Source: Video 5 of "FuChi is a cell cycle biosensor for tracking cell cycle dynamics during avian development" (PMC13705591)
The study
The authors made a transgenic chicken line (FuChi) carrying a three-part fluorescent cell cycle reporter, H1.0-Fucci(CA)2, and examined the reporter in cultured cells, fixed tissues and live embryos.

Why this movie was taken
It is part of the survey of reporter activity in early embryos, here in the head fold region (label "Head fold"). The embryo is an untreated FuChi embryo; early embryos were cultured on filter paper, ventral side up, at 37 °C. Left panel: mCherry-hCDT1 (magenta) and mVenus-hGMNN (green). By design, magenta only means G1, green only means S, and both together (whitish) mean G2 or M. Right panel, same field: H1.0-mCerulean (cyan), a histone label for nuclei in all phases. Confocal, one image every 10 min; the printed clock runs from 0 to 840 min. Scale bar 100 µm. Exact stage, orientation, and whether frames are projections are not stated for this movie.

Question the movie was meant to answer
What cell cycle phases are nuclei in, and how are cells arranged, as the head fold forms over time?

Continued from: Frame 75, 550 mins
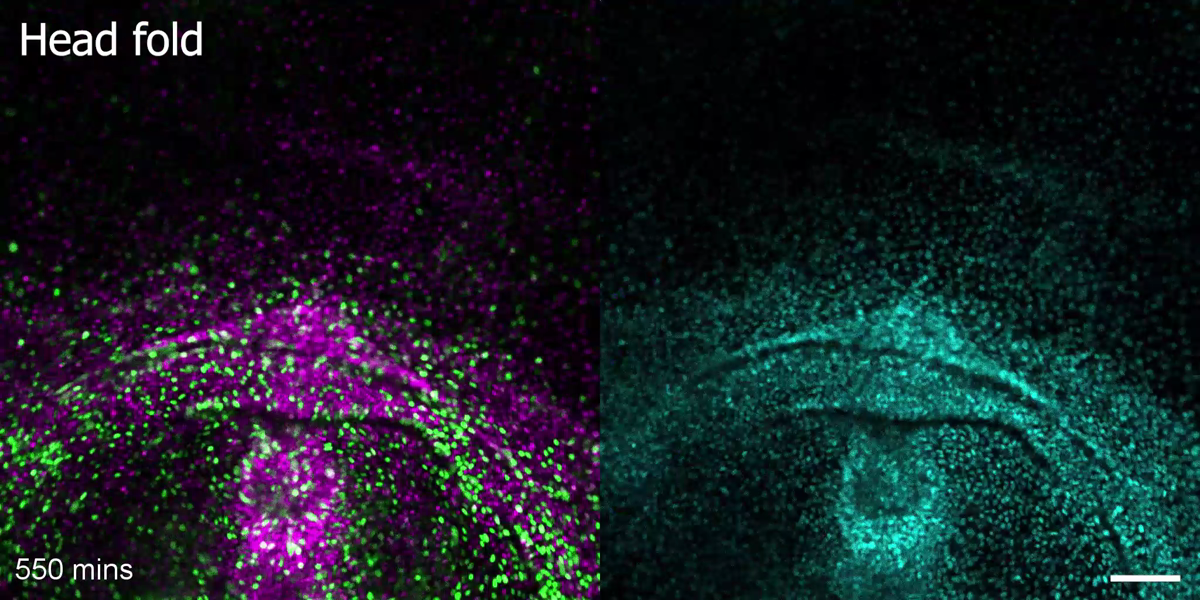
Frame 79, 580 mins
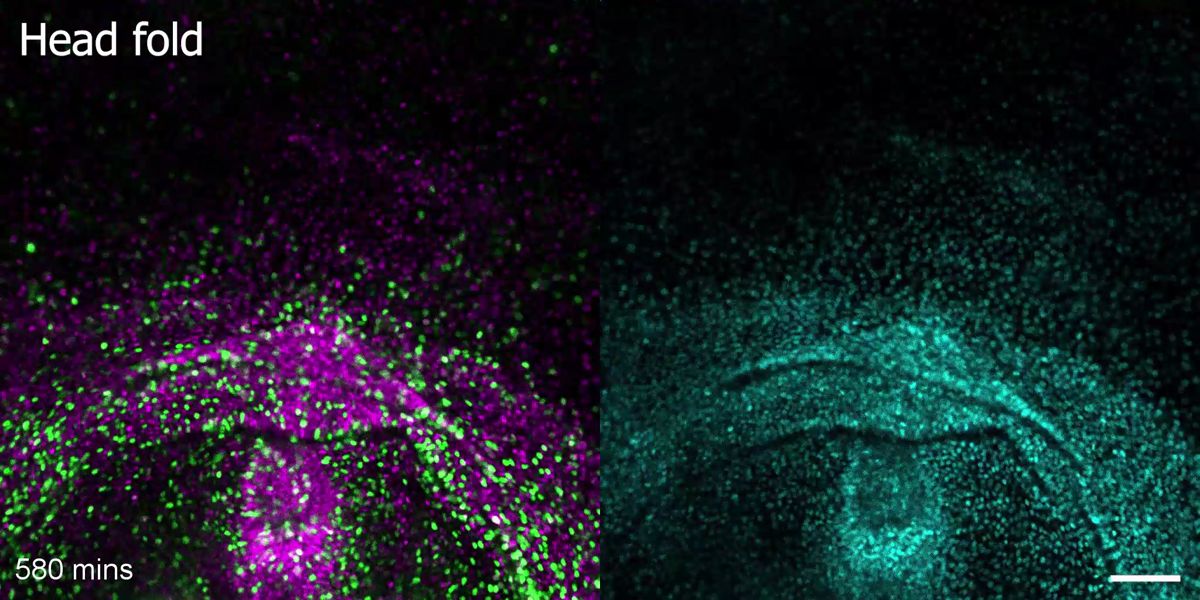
The head fold keeps sliding tailward, and the lagging flank is now joining it. The lip's rear edge advances roughly 30 µm at the midline and the front crest by a similar amount, while the closed end of the U moves about half as far, so the lip covers more of its front. On the lagging flank, the edge bends outward and tailward as its tissue slides about 20 µm toward the midline, making the entrance more symmetrical. The lip's midline now dips tailward over the U between two shallow arches, suggesting that midline tissue is held or carried differently from its neighbours.

On the leading flank, the lip's slit now runs down the inner edge while the outer cleft follows it in parallel, leaving a narrowing strip of tissue between the two bends.

H1.0-mCerulean becomes more even inside the U, consistent with its floor rising or a focal shift. Double-positive (G2 or M) nuclei remain there among G1 cells. The G1-rich midline and S-rich flanks persist, so folding still shows no accompanying phase wave.

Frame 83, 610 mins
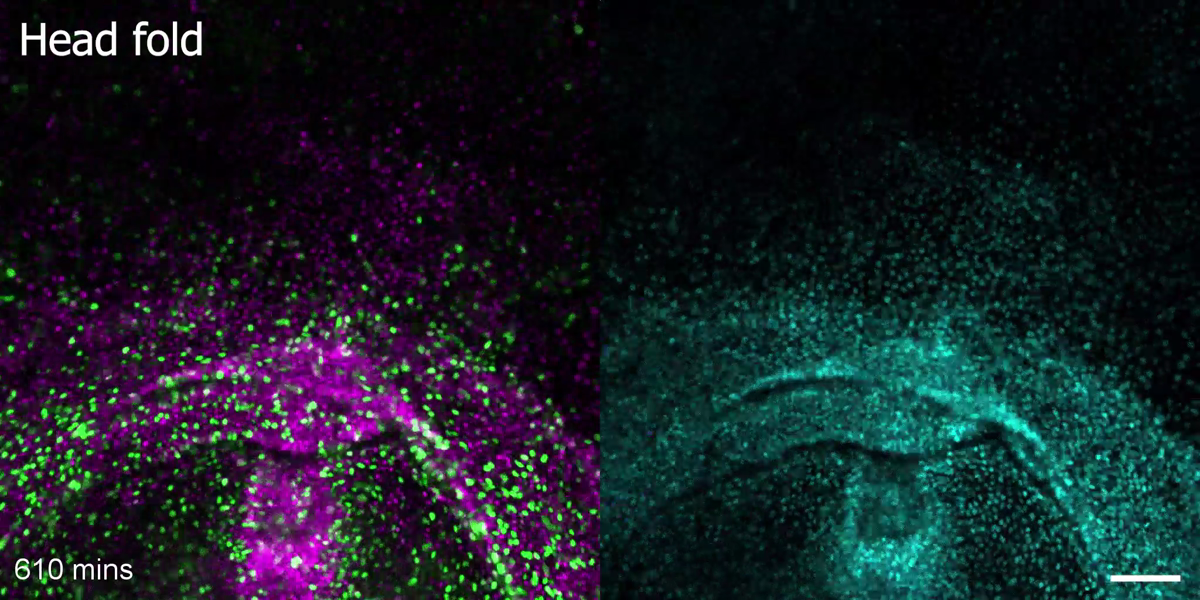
The head fold is now drawing together on its flanks as well as sliding tailward. On one flank, the front crest and lip crowd into one H1.0-mCerulean-bright corner as the strip between the two clefts narrows away and its edge shifts inward. On the other flank, nuclei slide about 25 µm toward the midline without forming a corner. This is how a foregut entrance would narrow as side folds swing in, although a tilting sheet or focal shift could also bring the two bends together.

The lip's midline moves about 25 µm tailward while the corner's apex hardly does, so the midline dip deepens over the U, whose closed end shifts less. Tissue ahead of the crest, which had been following the lip, now moves only about 15 µm.

S and apparently double-positive nuclei line this corner, but packing could superimpose S and G1 nuclei. The U looks more uniformly G1, with fewer obvious double-positive nuclei; some cells may have divided, but softer focus makes that uncertain. The G1-rich midline lip persists.

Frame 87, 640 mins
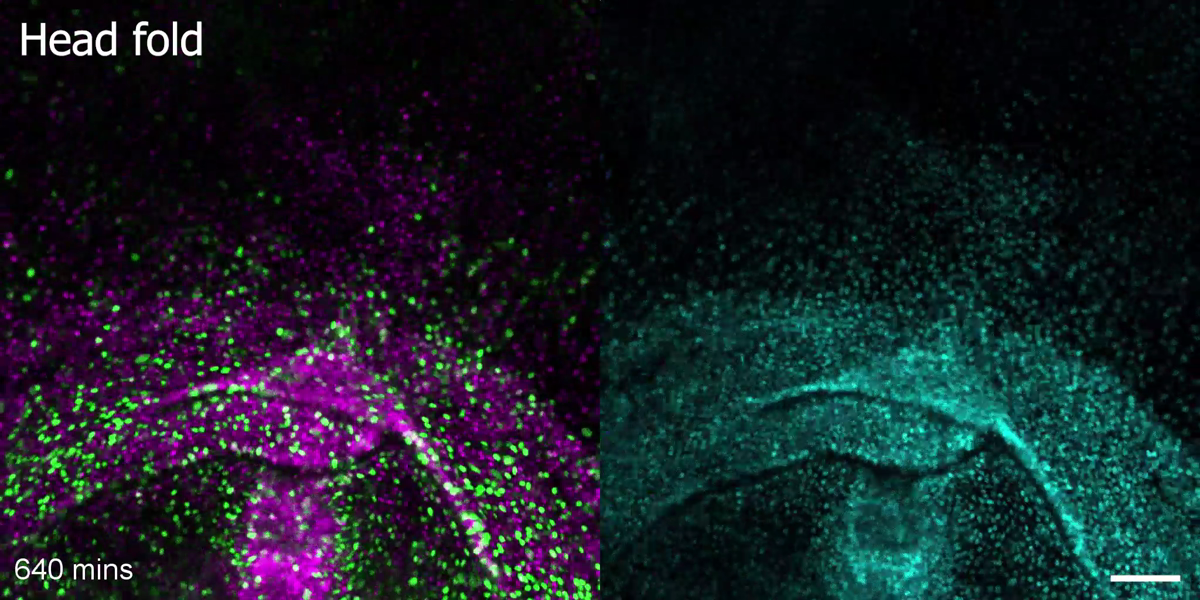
The head fold's front bend is becoming one continuous crease. H1.0-mCerulean shows the crest's two arms, uneven near the midline at 610 minutes, linked by a single line with a cleft behind it, running into the flank corner. The crest and the lip's midline both move about 20 µm tailward while the corner stays nearly still, so the tissue between them tapers toward that corner. Coordinated bending with this flank acting as a hinge would fit, as would the two folds merging there; a focal shift could sharpen the cleft too.

The flank beyond the corner is now a straighter, narrower ridge, suggesting stretch or a steeper tilt. On the opposite flank, the lip's edge becomes a clearer line curving tailward, supporting a broad arched foregut entrance.

S nuclei line up along the crest's thinner arm, while the midline stays G1-rich. Apparent double-positive nuclei persist on the flank ridge, though packing still limits that call. Scattered ones remain in the U, so its 610-minute shift toward G1 is not convincing evidence of division.

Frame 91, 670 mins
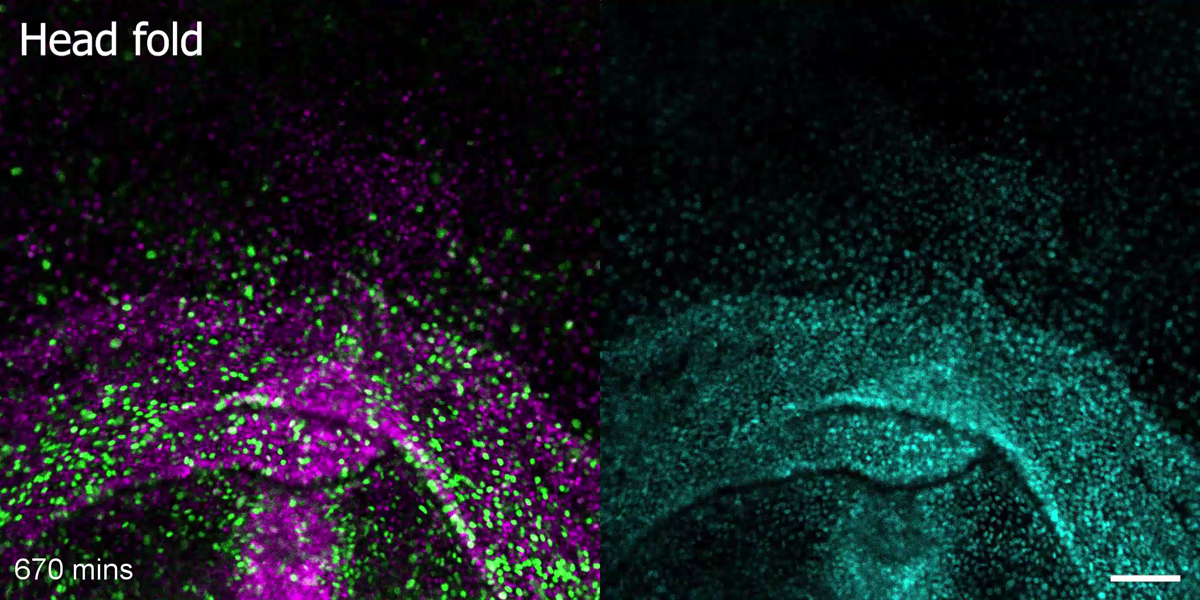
The head fold's lip is still sliding tailward, but the tissue ahead of it has stopped following. The lip's midline advances about 25 µm in 30 minutes, and the flank corner follows tailward, slightly less far. The corner is therefore a slower part of the same moving fold rather than the hinge I suggested at 640 minutes. Nuclei just ahead of the crest are almost stationary, and the sparse nuclei beyond the dense tissue now drift slightly headward. The head region is thus beginning to lengthen between its front and its lip.

H1.0-mCerulean resolves nuclei in the lip and surrounding sheet more crisply, while the U's rim and hollow blur. The lip probably rises toward the lens as the U drops out of focus, so fewer double-positive nuclei in the U do not show division. The crest's thinner arm also fades from its outer end, through flattening or the same focal change.

Along the flank ridge, a row of regularly spaced, apparently double-positive nuclei is now better separated, making G2 or M somewhat more credible, with S nuclei crowded just outside. The lip mixes S and double-positive nuclei among many G1 cells, so "G1-rich" there is only a bias.

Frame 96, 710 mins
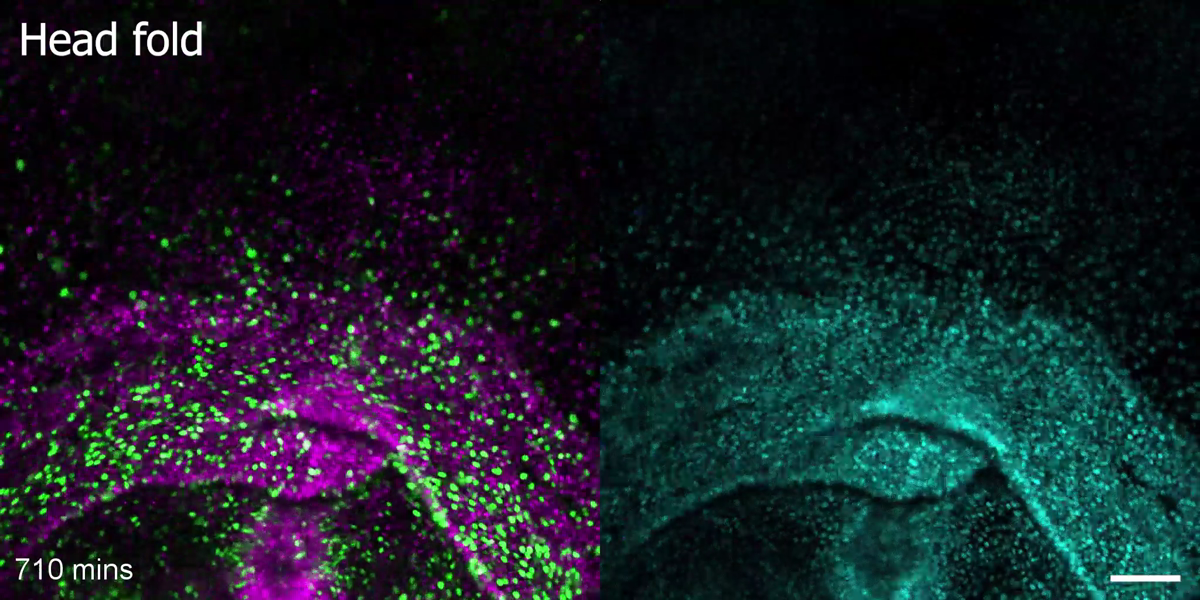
The head region is now stretching along its axis: its lip still slides tailward while its front edges headward. The lip's midline and the flank corner each advance about 20 µm tailward in 40 minutes, whereas the dense tissue's front border moves roughly 10–20 µm the other way. Nuclei at that border also move a few micrometres headward and those beyond it about 10 µm, so more than focus is changing. The head may be extending forward over the membrane ahead of it, or the surrounding blastoderm may be pulling on it.

The opposite flank's edge barely moves, although nuclei there keep sliding about 25 µm toward the midline. The lip now gains only about 7 µm on the tissue of the U beneath it.

H1.0-mCerulean shows the crest's thinner arm retreating from its outer end, leaving a short, broad crest with its cleft. The sheet is probably unbending there or leaving focus.

Pale, apparently double-positive nuclei on that arm become fewer and the crest's middle looks more uniformly G1. Some may have divided, but no divisions are resolved, and the same focal change could hide them. S nuclei still fill both flanks, so their bias outlasts folding.

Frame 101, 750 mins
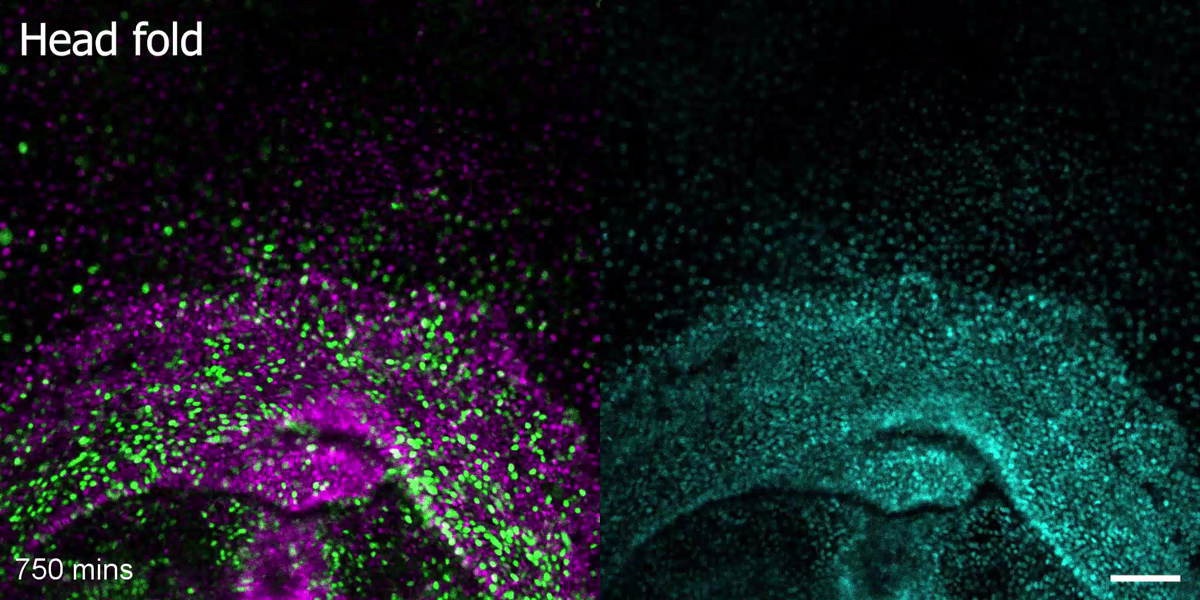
The head region keeps lengthening as its two ends move apart. The lip's midline moves about 15–20 µm tailward in 40 minutes and the flank corner slightly more, while the dense tissue's front border shifts about 10–25 µm headward. Sparse nuclei beyond the border move headward too, by about 20 µm, faster than those at the border. Pull from the surrounding blastoderm would fit that gradient, as would active forward growth of the head with the membrane sliding ahead; the movie cannot separate them.

The tissue of the U beneath the lip moves almost as far as the lip, so little more of it is being covered. Its rim and hollow are hard to make out, partly because they are dropping out of focus.

The crest's cleft shortens by roughly 50 µm from its outer end. S and pale, apparently double-positive nuclei now lie where that end was. The walls may be meeting there, or a neighbouring layer may have entered the focal plane. H1.0-mCerulean also shows the crest and flank ridge softening from bright lines into broader bands, as expected if more of a tilted sheet faces the lens.

The lip and crest remain G1-rich, while S nuclei fill both flanks, so tissue movement continues without an evident phase wave.

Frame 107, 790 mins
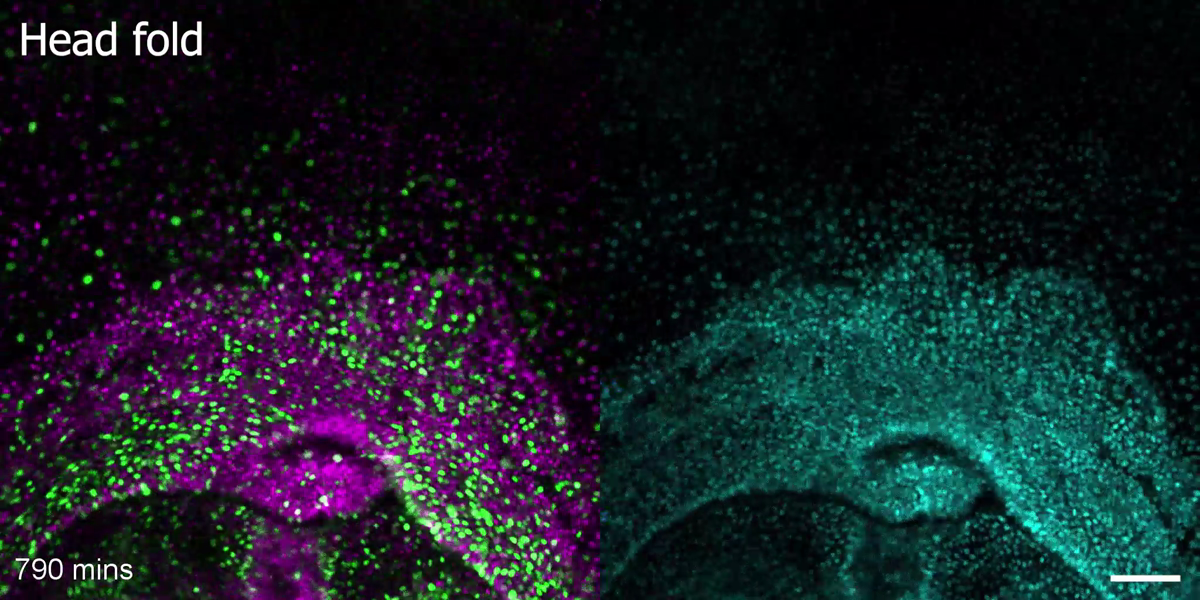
The head region is still lengthening in both directions, and its front bend is tightening. The crest and flank corner move about 20 µm tailward in 40 minutes and the lip's midline about 15 µm, so the strip between crest and lip shortens a little. Meanwhile the dense tissue's front moves headward, by up to about 25 µm beside the midline, with its nuclei going the same way. Most of the lengthening therefore lies between the crest and the front border.

H1.0-mCerulean shows the crest's cleft arching more strongly, its ends curving tailward, so the strip becomes a rounder, compact mound. The fold is probably curling more tightly here, though a shifted optical section could add to it. The cleft's outer end stays open as the S-phase smear beside it fades, so the wall meeting I suggested at 750 minutes looks less likely than another layer passing through focus.

At the front border, nuclei briefly outline a pointed loop at about 760 minutes, leaving a small peak by 790. The sheet is probably puckering locally as it advances headward.

Crest and mound remain G1-rich, with scattered double-positive (G2 or M) nuclei in the mound, and S nuclei still fill both flanks.

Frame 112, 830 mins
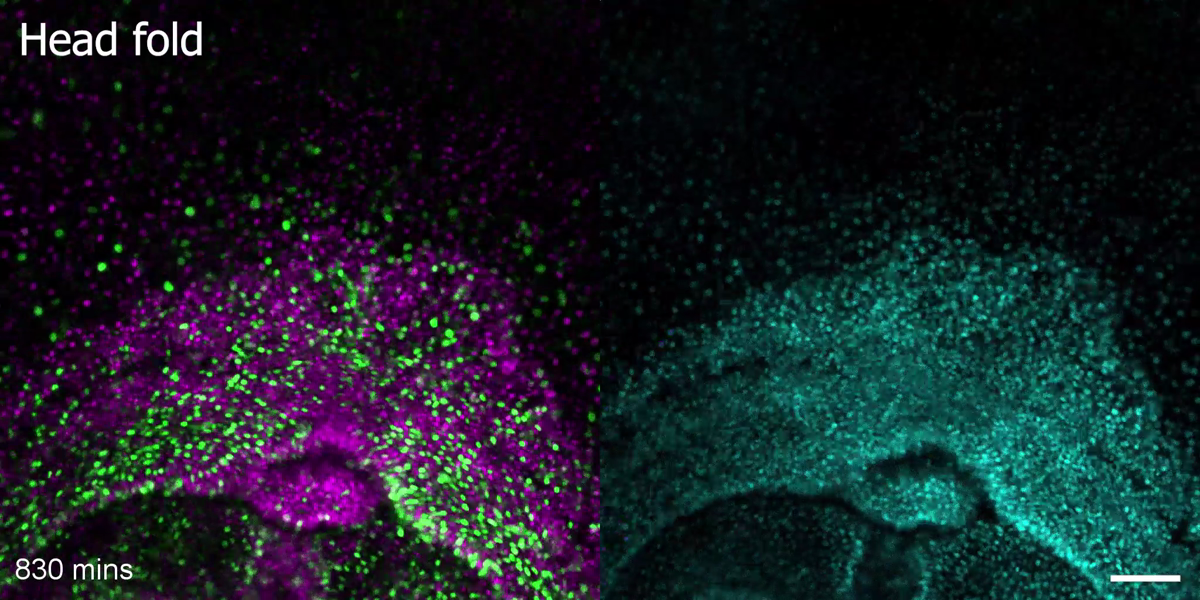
The head fold's tailward slide is nearly spent while its front keeps extending headward. The lip's midline and the front crest each move only about 10–15 µm tailward in 40 minutes, or roughly 0.3 µm per minute, as the last step of a gradual slowing, and the tissue beneath the lip moves at nearly the same pace. The dense tissue's front border moves about 10–25 µm headward, its small peak merging into a smoother, advancing dome as nuclei fill the notch beside it. The head region is therefore lengthening from its front as much as from its lip.

H1.0-mCerulean shows the cleft widening into a pocket that curves around one side of the mound and separates it more fully from the flank ridge. The mound is probably becoming a more distinct, rounded bulge as the sheet curls or sinks around it, although a deeper optical section could look similar.

Several bright double-positive (G2 or M) nuclei in the mound disappear by about 810 minutes, though a few remain along its tailward edge. Some may have divided, but no daughter pairs are resolved. S nuclei remain dense in both flanks and elongated along one of them, so regional phase bias outlasts the slowing.

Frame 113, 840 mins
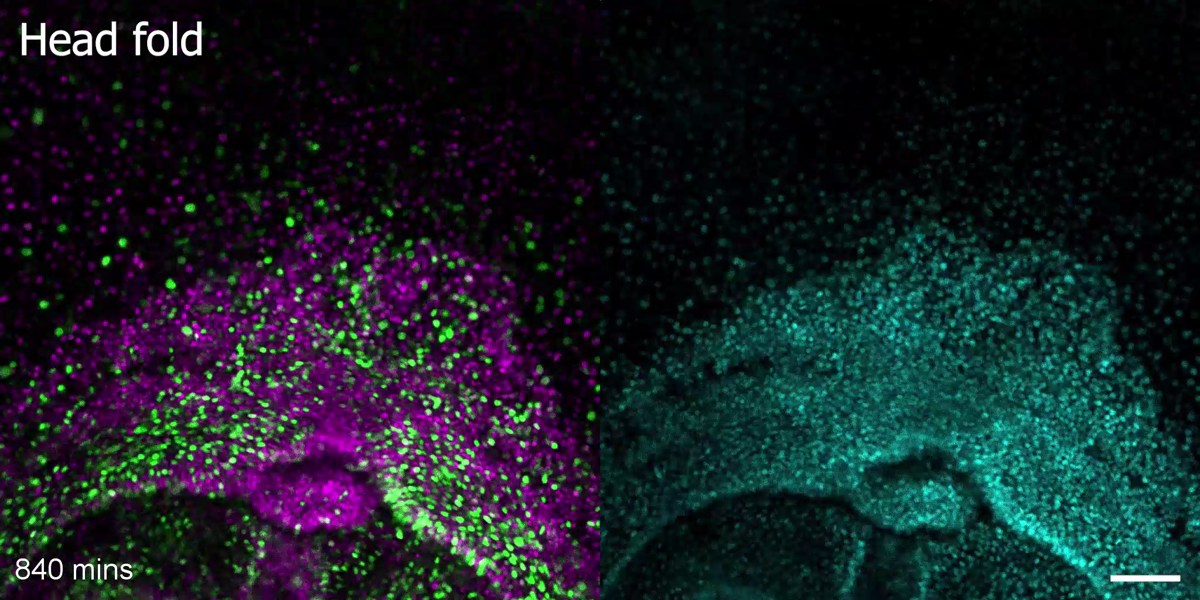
The head fold has barely changed in this last 10 minutes. The lip and front crease shift tailward by only about 5 µm, too little to say whether the slide is still slowing. The H1.0-mCerulean pocket still curves around the G1-rich mound and separates it from the flank ridge, and a few double-positive (G2 or M) nuclei remain along the mound's tailward edge, so some cells there are still cycling toward division.

S nuclei stay dense in both flanks, many elongated along the fold. Over 14 hours, flank tissue has converged on the midline, the sheet has bent into a tailward-moving lip, probably roofing the early foregut, and the head has then lengthened as its front moved headward away from that lip. A G1-biased midline and S-rich flanks emerged without a phase wave. That pattern fits regional differences in cycling alongside folding by tissue movement, though cause is untested and overlapping layers limit which tissue each bias belongs to.

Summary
The head fold forms here as flank tissue converges on the midline, the sheet bends, and a lip moves tailward, probably roofing the early foregut. The reporter reads phase-specific destruction of CDT1 and geminin fragments, while H1.0-mCerulean follows every nucleus.

At 0 minutes, G1, S and double-positive (G2 or M) nuclei were intermingled. From about 100 minutes both flanks streamed inward, fastest at about 1 µm/min between 210 and 310, while the midline flowed tailward. A U-shaped, steep-walled crease, possibly neural groove, formed where the streams met (210–360). By 420 minutes a slit had opened ahead of it beneath a lip, the best candidate for the foregut entrance. The lip slid tailward at about 1.2 µm/min until 490, roughly twice as fast as the U beneath it, then slowed steadily to about 0.3 µm/min by 830, when the two moved almost together. A second bend formed along the lip's front by 460. From about 670 minutes the dense head tissue's front moved headward while the lip still moved tailward, so the head region lengthened; a pocket curved around a rounded midline mound by 830–840.

The midline became G1-biased and the flanks S-rich, without a visible phase wave. Tissue movement and cell shape change probably dominate the folding; their forces were not measured.

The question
Partly answered. All reporter states are present throughout: mixed at 0 minutes, then regionally biased, with an S-rich flanking arch and G1-richer midline evident from 310 minutes, clear at 420 and 550, and still present at 710 and 840. Geminin's share of the displayed reporter signal fell at the midline from about 0.45 at 0 minutes to 0.28 by 490, but rose slightly in the flanks, from about 0.40 to 0.45. Arrangement is answered better: nuclei line the U at 310–420, the lip and crest at 550, and the mound and flank ridge at 840.

Phase proportions and individual transitions remain uncertain. Layers overlap and focus changes, stacked G1 and S nuclei can mimic G2 or M, G2 is not separated from M, and no divisions were resolved. The regional bias could therefore partly reflect which layer is in view.

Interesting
1. The S-rich arch lasts nearly nine hours, probably longer than one S phase, while its tissue keeps moving, so cells may be entering S repeatedly or being replaced. It might include heart-forming mesoderm or endoderm. Confidence: moderate for persistence, low for identity. Test with EdU pulses, single-cell tracking, and NKX2-5 and SOX17 staining in sections.

2. The midline strip, crest and mound stay G1-biased. Midline cells may have a long G1 or be leaving the cycle; another FuChi embryo from the same study shows a CDT1-rich notochord, which could account for the strip but not clearly for the crest and mound. Confidence: moderate for the bias, low for the cause. Test by measuring G1 length by depth-resolved tracking, with TBXT, SOX2, SOX17 and p27 staining. Local cycle arrest would test whether it affects bending.

3. Double-positive nuclei cluster at the U's closed end from about 310 to 460 minutes. If this is neural epithelium, nuclei may be gathering apically in G2, as neural progenitor nuclei do in other work (PMC4309187). Confidence: low, because packing confounds it. Test with phospho-histone H3, apical aPKC and transverse optical sections.

4. The head's front and lip move apart from about 670 minutes, with nuclei beyond the border moving headward fastest. This suggests blastoderm pull or forward head growth. Confidence: high for the movement, low for the cause. Test by cutting the blastoderm ahead of the head and watching whether the front recoils.

